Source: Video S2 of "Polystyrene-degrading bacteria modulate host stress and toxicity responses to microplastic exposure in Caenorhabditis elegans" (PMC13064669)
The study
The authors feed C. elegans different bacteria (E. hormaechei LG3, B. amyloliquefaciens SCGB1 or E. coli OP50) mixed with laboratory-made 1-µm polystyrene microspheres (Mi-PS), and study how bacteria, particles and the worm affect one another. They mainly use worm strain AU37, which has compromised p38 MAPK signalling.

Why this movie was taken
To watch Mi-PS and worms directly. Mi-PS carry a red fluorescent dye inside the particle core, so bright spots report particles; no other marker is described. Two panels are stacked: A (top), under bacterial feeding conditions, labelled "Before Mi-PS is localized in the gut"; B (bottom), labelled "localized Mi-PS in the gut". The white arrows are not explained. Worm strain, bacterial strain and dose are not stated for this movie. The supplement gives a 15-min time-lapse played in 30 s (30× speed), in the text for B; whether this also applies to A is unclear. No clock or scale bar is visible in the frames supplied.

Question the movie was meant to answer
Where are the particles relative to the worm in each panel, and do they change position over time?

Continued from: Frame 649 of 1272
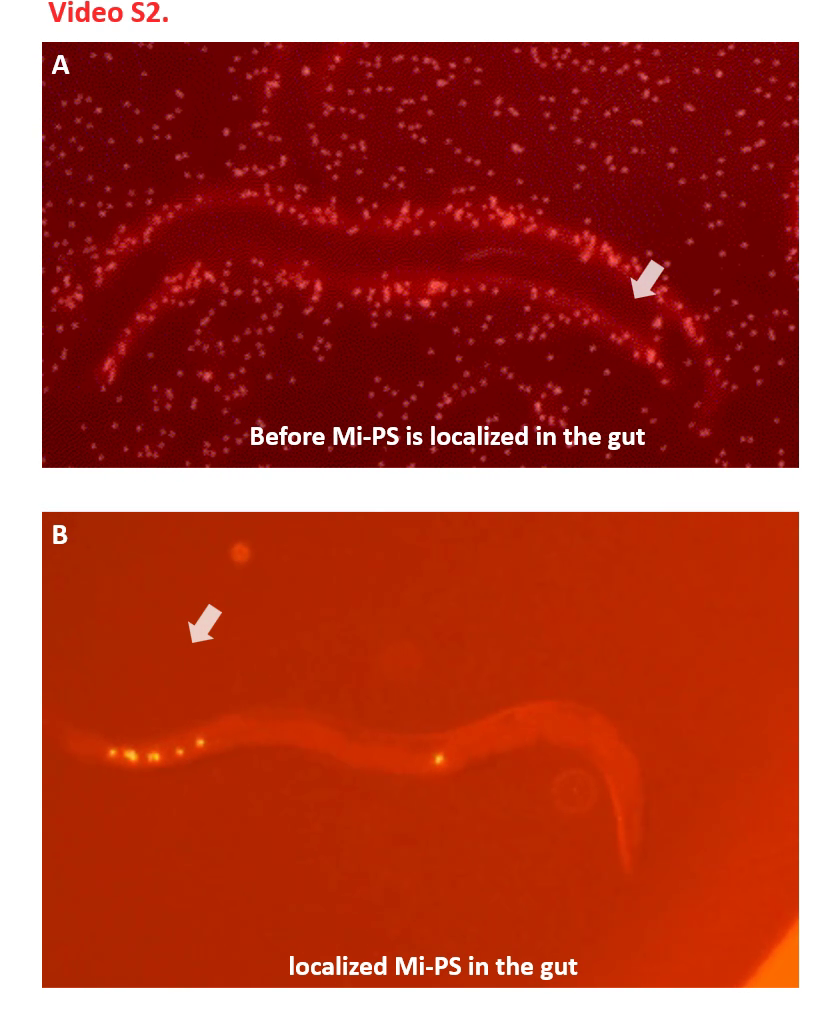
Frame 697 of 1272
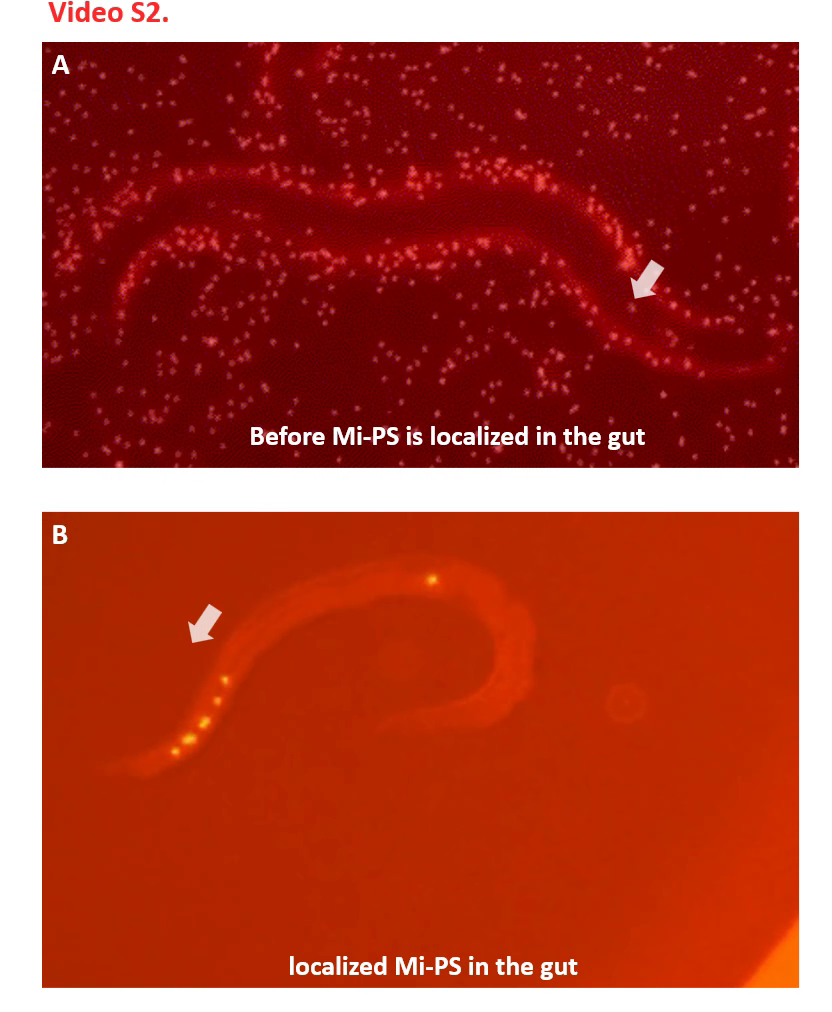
In B, the worm goes from slow repositioning to fast thrashing, and its Mi-PS again ride through unmoved. It first unhooks the far end and slips slightly lengthwise, row end leading. Its body-wall muscles then flex the whole body: the row end curls and the trunk swings fast enough to smear the mid-body spot, then the row. As it slows, the far half closes into a deep hook. All five spots reappear in order, with nearly the same row length and distance to the mid-body spot. A ring outside drifts on at steady speed despite this thrashing, so it probably lies at another depth and says little about fluid near the worm.

In A, the mid-trunk streak fades as its particles run on, and a file of discrete spots then appears in the far trunk and slows: the first pulse has arrived. The streak's fading thus marks transport past that point, not loss of signal. The tapered end swings from a downward curve to an outward reach, then settles, while trunk, flank Mi-PS and free particles drift together, so the trunk's displacement is not a bend through a still field.

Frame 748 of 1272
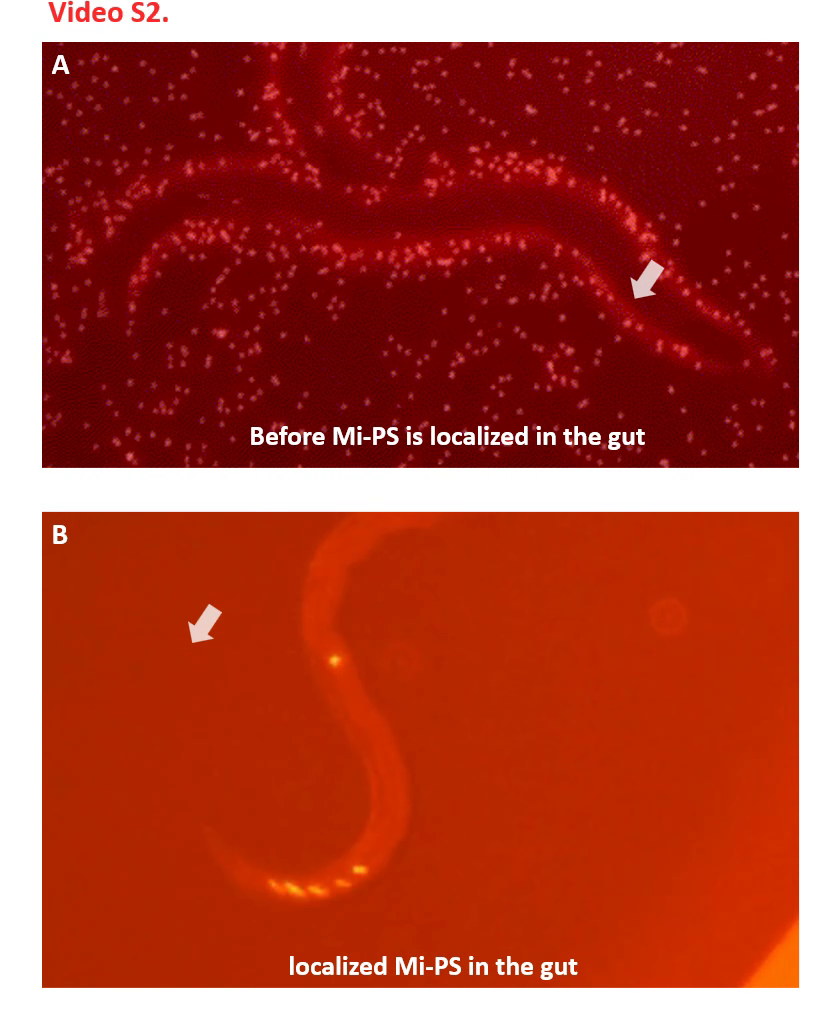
In B, the worm makes its strongest contraction so far. Body-wall muscles straighten it, carrying the row end briefly out of view, then curl it into a nearly closed loop that reopens as an S, with the far end now outside the field. Such coiling resembles the omega turns worms use to reorient, but could be thrashing in liquid. All five Mi-PS spots return in order, with row length and distance along the body to the mid-body spot almost unchanged, so even this extreme bending does not visibly displace them. Particles free in a fluid-filled lumen would probably slosh, which favours trapping in lumen contents or against the gut wall. The worm first advances row end first, then far end first, so head and tail remain unresolved.

A replays its second half: the tapered end relaxes its recurve while distant particles are almost still, the second pulse of Mi-PS runs inward, the far batch streaks away round the bend, and the second worm meets the trunk. The contact is the same recorded event as before, so it is not independent support for merging liquid films over pushing.

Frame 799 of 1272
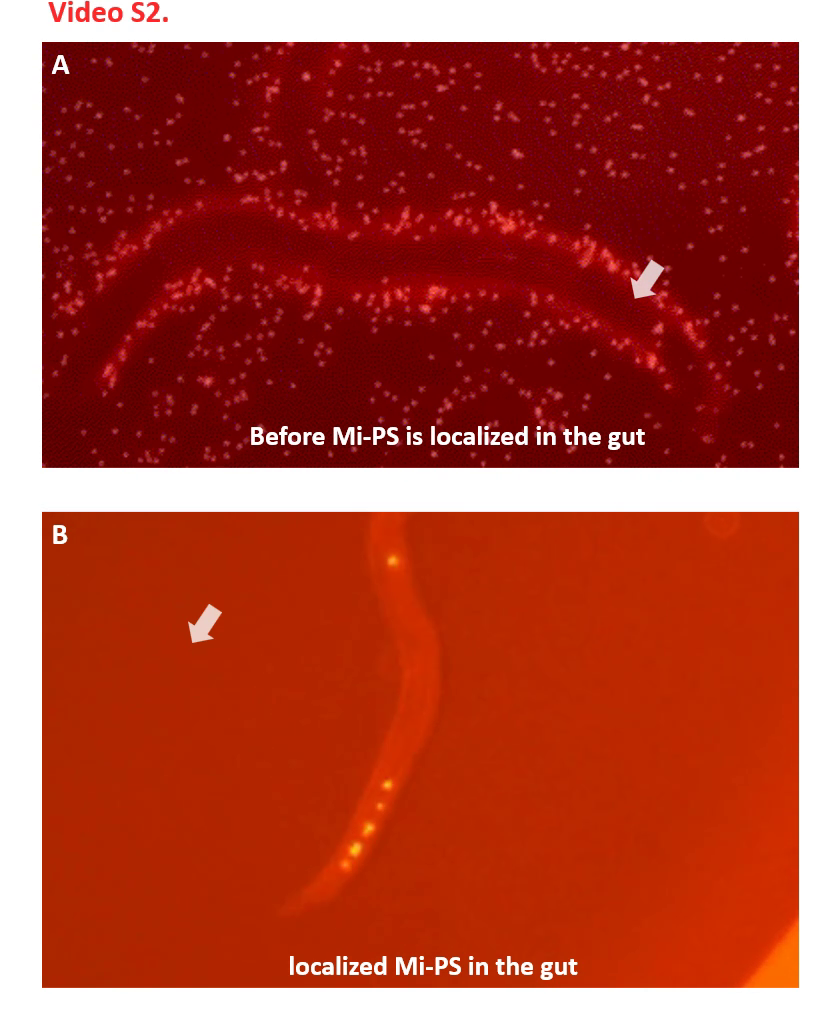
In B, the worm's body-wall muscles release the tight curl at the row end, and the nearly straightened trunk then forms a shallow bend that travels past the mid-body Mi-PS spot toward the row while the worm slips slightly, far end leading. The bend passes but the spot stays with its tissue. Row length, order of the five spots and their distance along the body to the mid-body spot hardly change. A travelling bend could squeeze the gut, yet moves no cargo visibly, which again fits trapping in lumen contents or at the wall. The direction suits forward crawling if the far end is the head, reversal if it is the tail, so polarity stays open.

In A, the clip restarts with the worms apart, so no separation of bodies or liquid films is seen. The trunk and the particles around it drift together, and late on the tapered end curls downward. The spots inside the trunk near that end, still for most of the stretch, then begin their inward run. Their sudden start suggests a pulse of luminal flow instead of steady drift, whether from pumping or from a defecation contraction.

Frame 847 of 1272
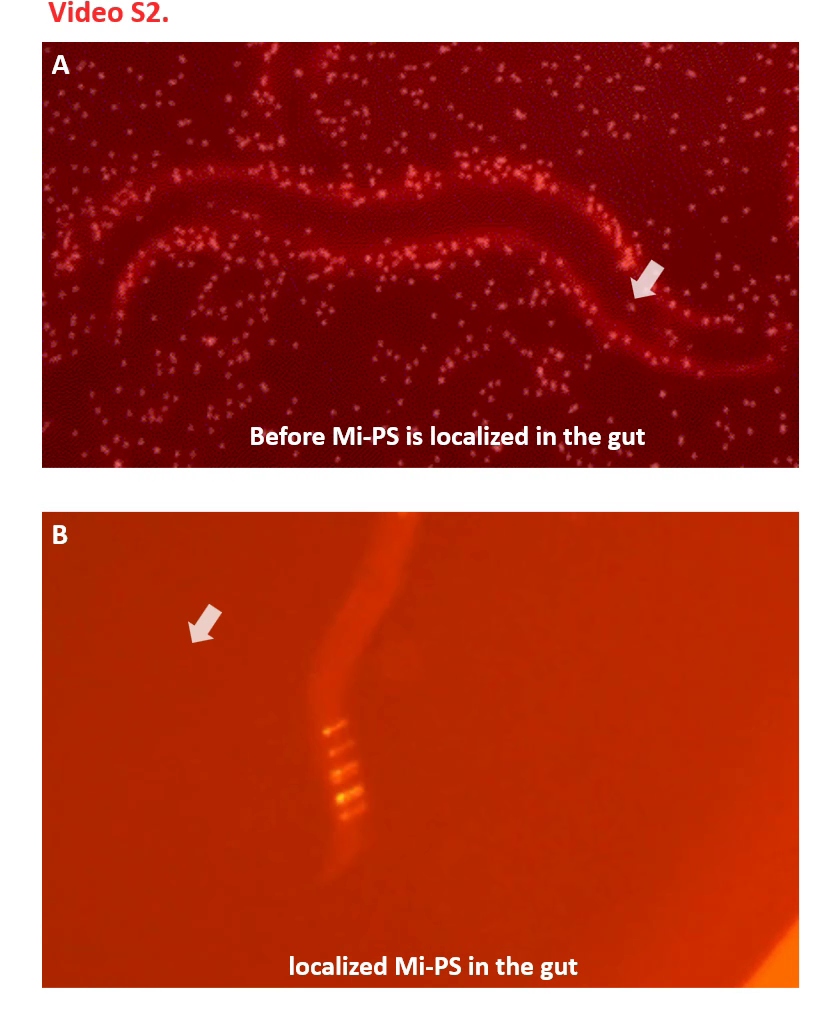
In B, the worm goes from near stillness to rapid bending, and the Mi-PS again travel with the body segments around them. Body-wall muscles first swing the row end outward fast enough to smear all five spots and the mid-body spot. The trunk then recurves into an S, and five sharp spots return in order, at nearly the same distance along the body from the mid-body spot. A second swing, with a slip far end leading, smears the row again into five similar parallel streaks. The mid-body spot drops from view, probably because the slip carried it to the field edge, so this is not evidence of its loss.

In A, the replayed first pulse runs the length of the trunk and slows into separate spots in its far part. The tapered end sweeps from a downward curve into an outward recurve, and particles caught in the crook of that bend smear, probably dragged past the body. Those streaks lie at the worm's edge and differ from the midline streaks, which advance along the gut's path. The trunk and the free particles drift together, so flank Mi-PS keeping pace with it does not show adhesion.

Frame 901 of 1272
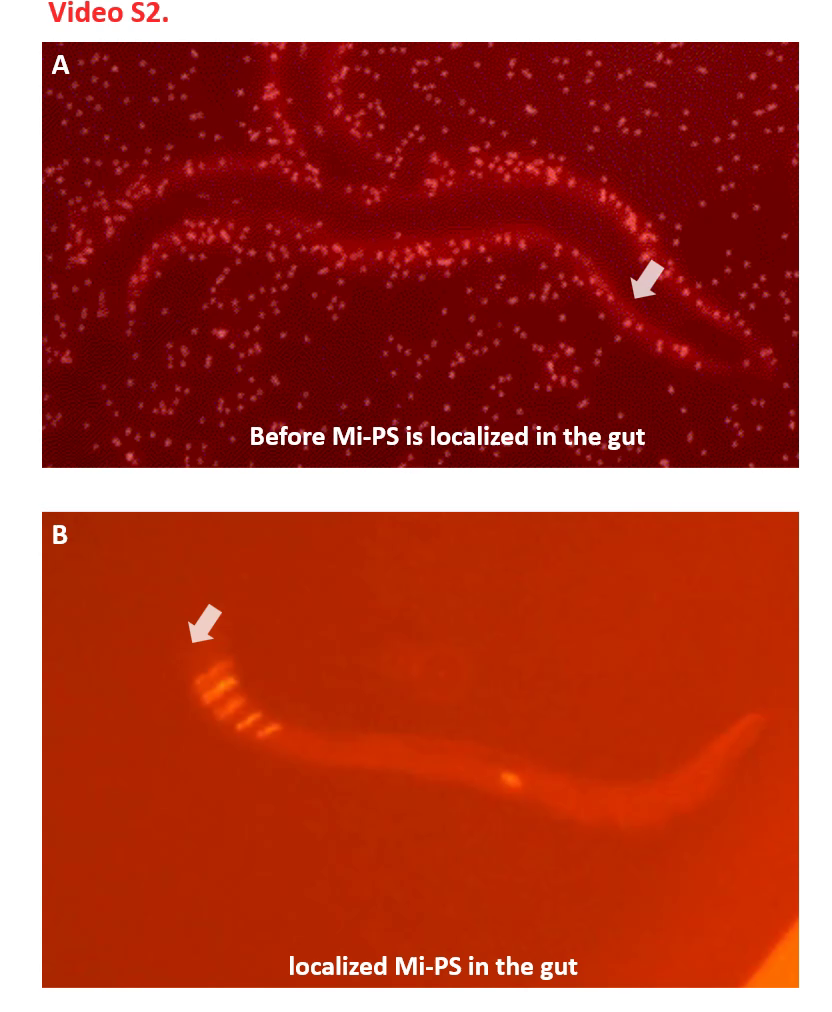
In B, the worm bends its whole body hard, and its Mi-PS still hold position. It slips row end leading, bringing the mid-body spot back into view and confirming that the spot was never lost. Body-wall muscles then hook the row end and close the body into a near-complete loop, the far end curving round toward the row end, before it reopens into a shallow S. Despite this coil, the five spots keep their order and row length, and their distance along the body to the mid-body spot hardly changes. Late on, the streaks lengthen toward the tip, as expected if the row swings with the bending end instead of sliding along the lumen. After many minutes on the stated scale, retention gains further support.

A replays the tapered end relaxing into a straighter reach, the second inward pulse of Mi-PS, the departure of the earlier batch round the far bend and the single recorded contact with the second worm. The internal streaks fade because their particles move on along the body, while particles outside stay still.

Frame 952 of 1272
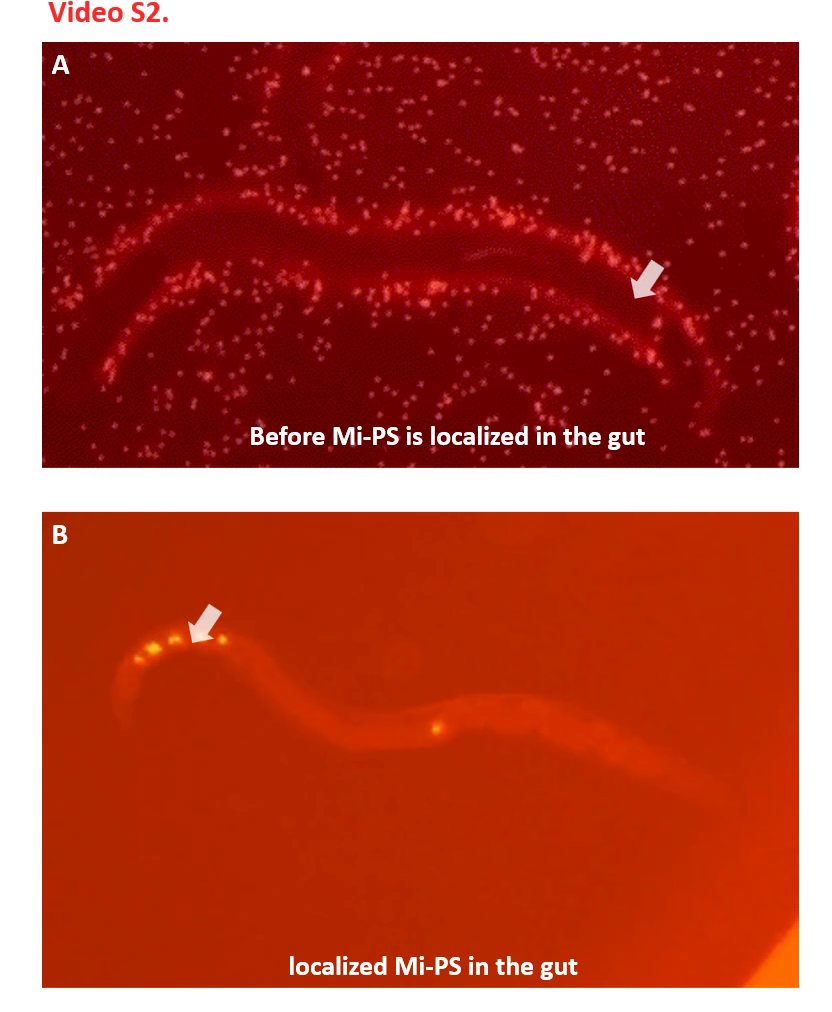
In B, the worm returns to the straight pose of the opening frame, and the footage repeats from there: the row end curls, reopens, and the body takes up the same S. One clip of about 900 frames has therefore been shown, and the stated 15 minutes can cover at most that clip. Through all of it the five Mi-PS spots held their order and their row length within about 2%, and kept their place along the body relative to the mid-body spot. This replay adds no observation time, so the case for retention rests on what has already been seen.

A also restarts, with the worms apart because the clip has gone back to its beginning. Worm and particles drift together, the tapered end hooks downward, and the spots inside the trunk near it start their inward run again along the mid-trunk. The streak returns with the curl only because the same event is shown again; it reports Mi-PS moving along the gut, and its link to the curl has been recorded once.

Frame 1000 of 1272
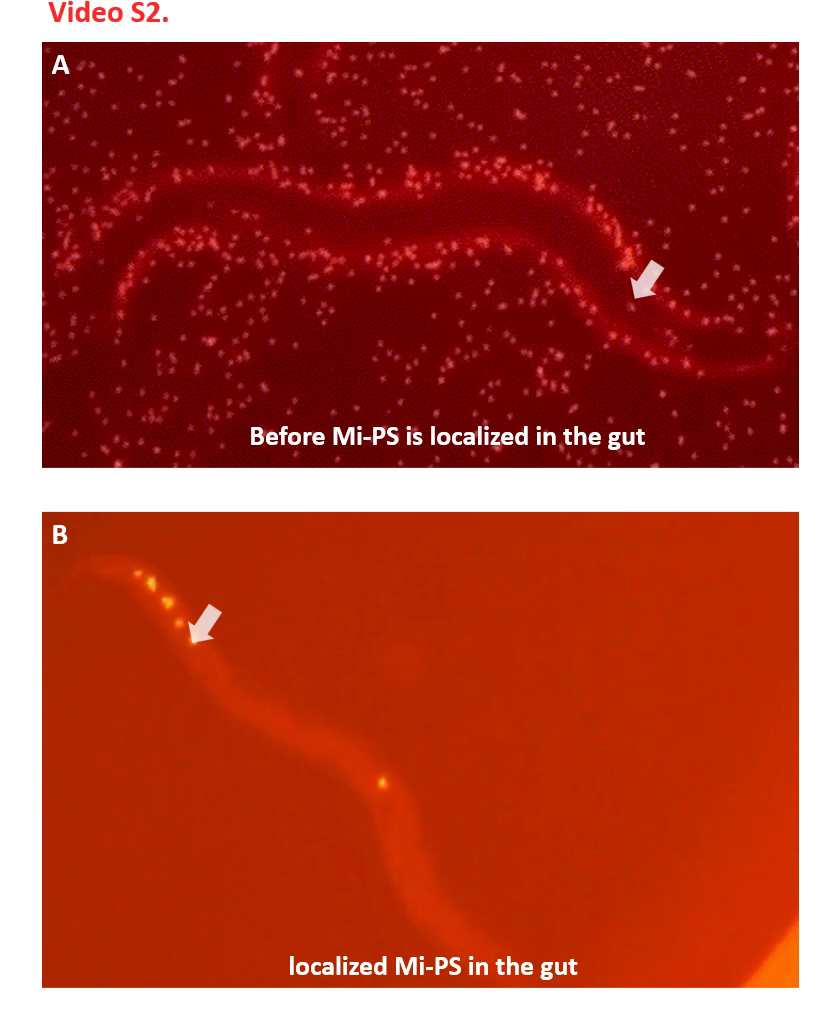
In B, the replay shows the deep hook of the far half, its opening, and the fast outward swing of the row end before the body nearly straightens and slips far end leading. The Mi-PS again stay with their tissue: five spots return in order, at nearly the same distance along the body from the mid-body spot. Because these are the opening bends shown again, they do not lengthen the period over which the cargo was watched.

In A, the replayed first pulse crosses the trunk and slows into a file of spots in its far part, while the tapered end changes from a downward hook to an outward reach. The mid-trunk streak fades while the end is still curled because its particles have moved on. Trunk, flank Mi-PS and free particles drift together, so particles on the trailing flank keeping pace with the body need neither adhesion nor a surface film. Worm A therefore moves luminal Mi-PS quickly, and worm B, during equally strong bending, does not.

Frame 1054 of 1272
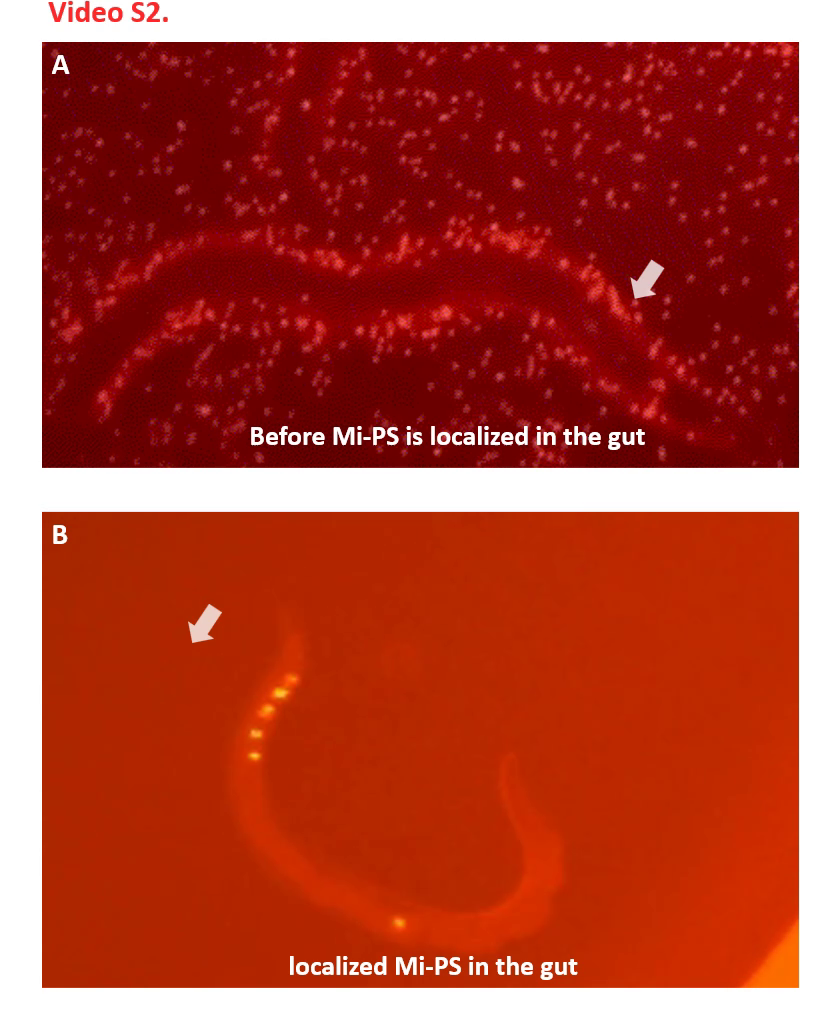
In B, the replayed worm goes from near rest to vigorous bending, with its Mi-PS keeping their places in the tissue. After a small lengthwise slip, body-wall muscles curl the row end while the mid-body spot smears, then the whole body closes into a U. All five spots stay in order, with row length nearly unchanged. With both ends visible, the row spans roughly a tenth to a fifth of body length, and the single spot lies just past halfway. Both suit the digestive tract, but head and tail stay unresolved.

In A, the clip plays to its end: the second pulse of Mi-PS runs inward from the tapered end, the earlier batch streaks round the far bend and a cluster appears in the far end of the body, and the second worm touches the trunk. The final jump is the restart, so neither separation nor expulsion is shown. A one-way passage from one end of the body toward the other fits swallowed cargo heading for the anus, which would make the tapered end the head, but flow during defecation can run either way in other worms (PMC9492717).

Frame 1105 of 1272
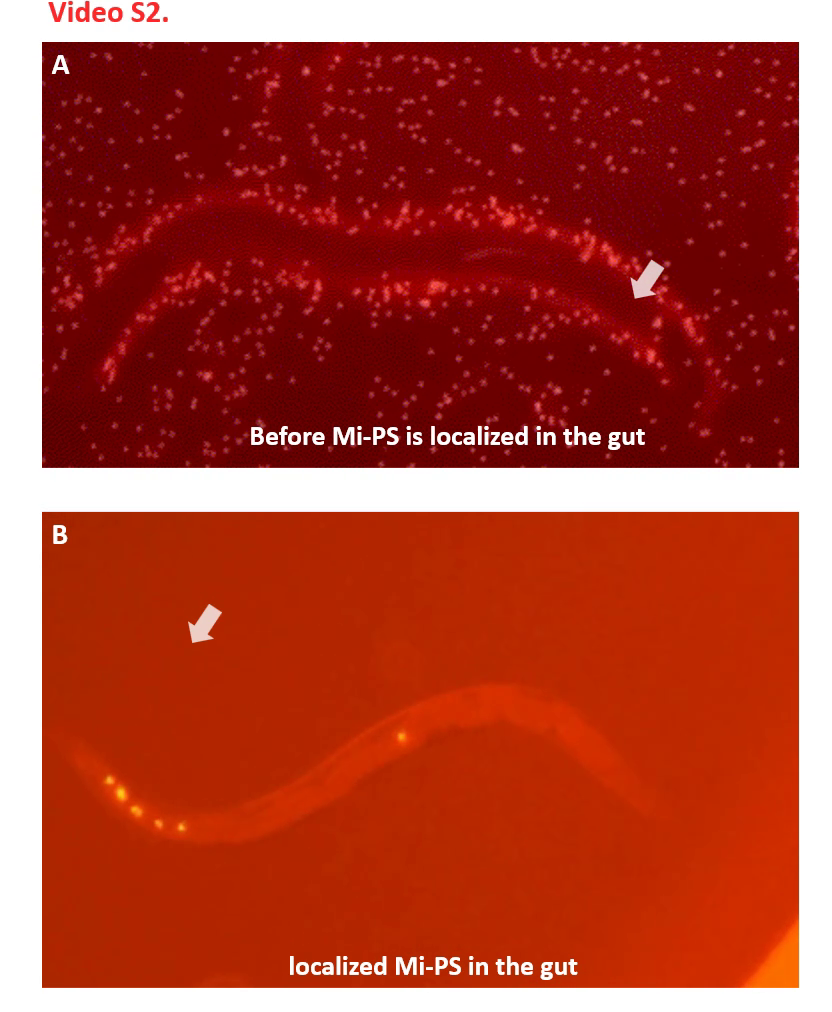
In B, the replay shows the U opening with a fast whole-body swing, then slowing into crawling-like undulation, and the Mi-PS ride with the tissue. During the swing the five spots and the mid-body spot smear in parallel with their own segments. They then sharpen in the same order, with row length and distance along the body to the mid-body spot hardly changed. As the far end relaxes from its hook, the worm slips slightly along its own curve, row end leading. Nothing new bears on retention here, and each spot may be several particles.

In A, worm and field drift together and the tapered end then curls downward, its lined flanks bending with it. A streak appears near that end and soon lies farther back along the trunk, though flank clusters shift little lengthwise. This is the first pulse of Mi-PS moving inward: the streak breaks from spots that had rested there, follows the body's curve and leads on to the far trunk, which a surface reflection or a passive particle at another depth would not do.

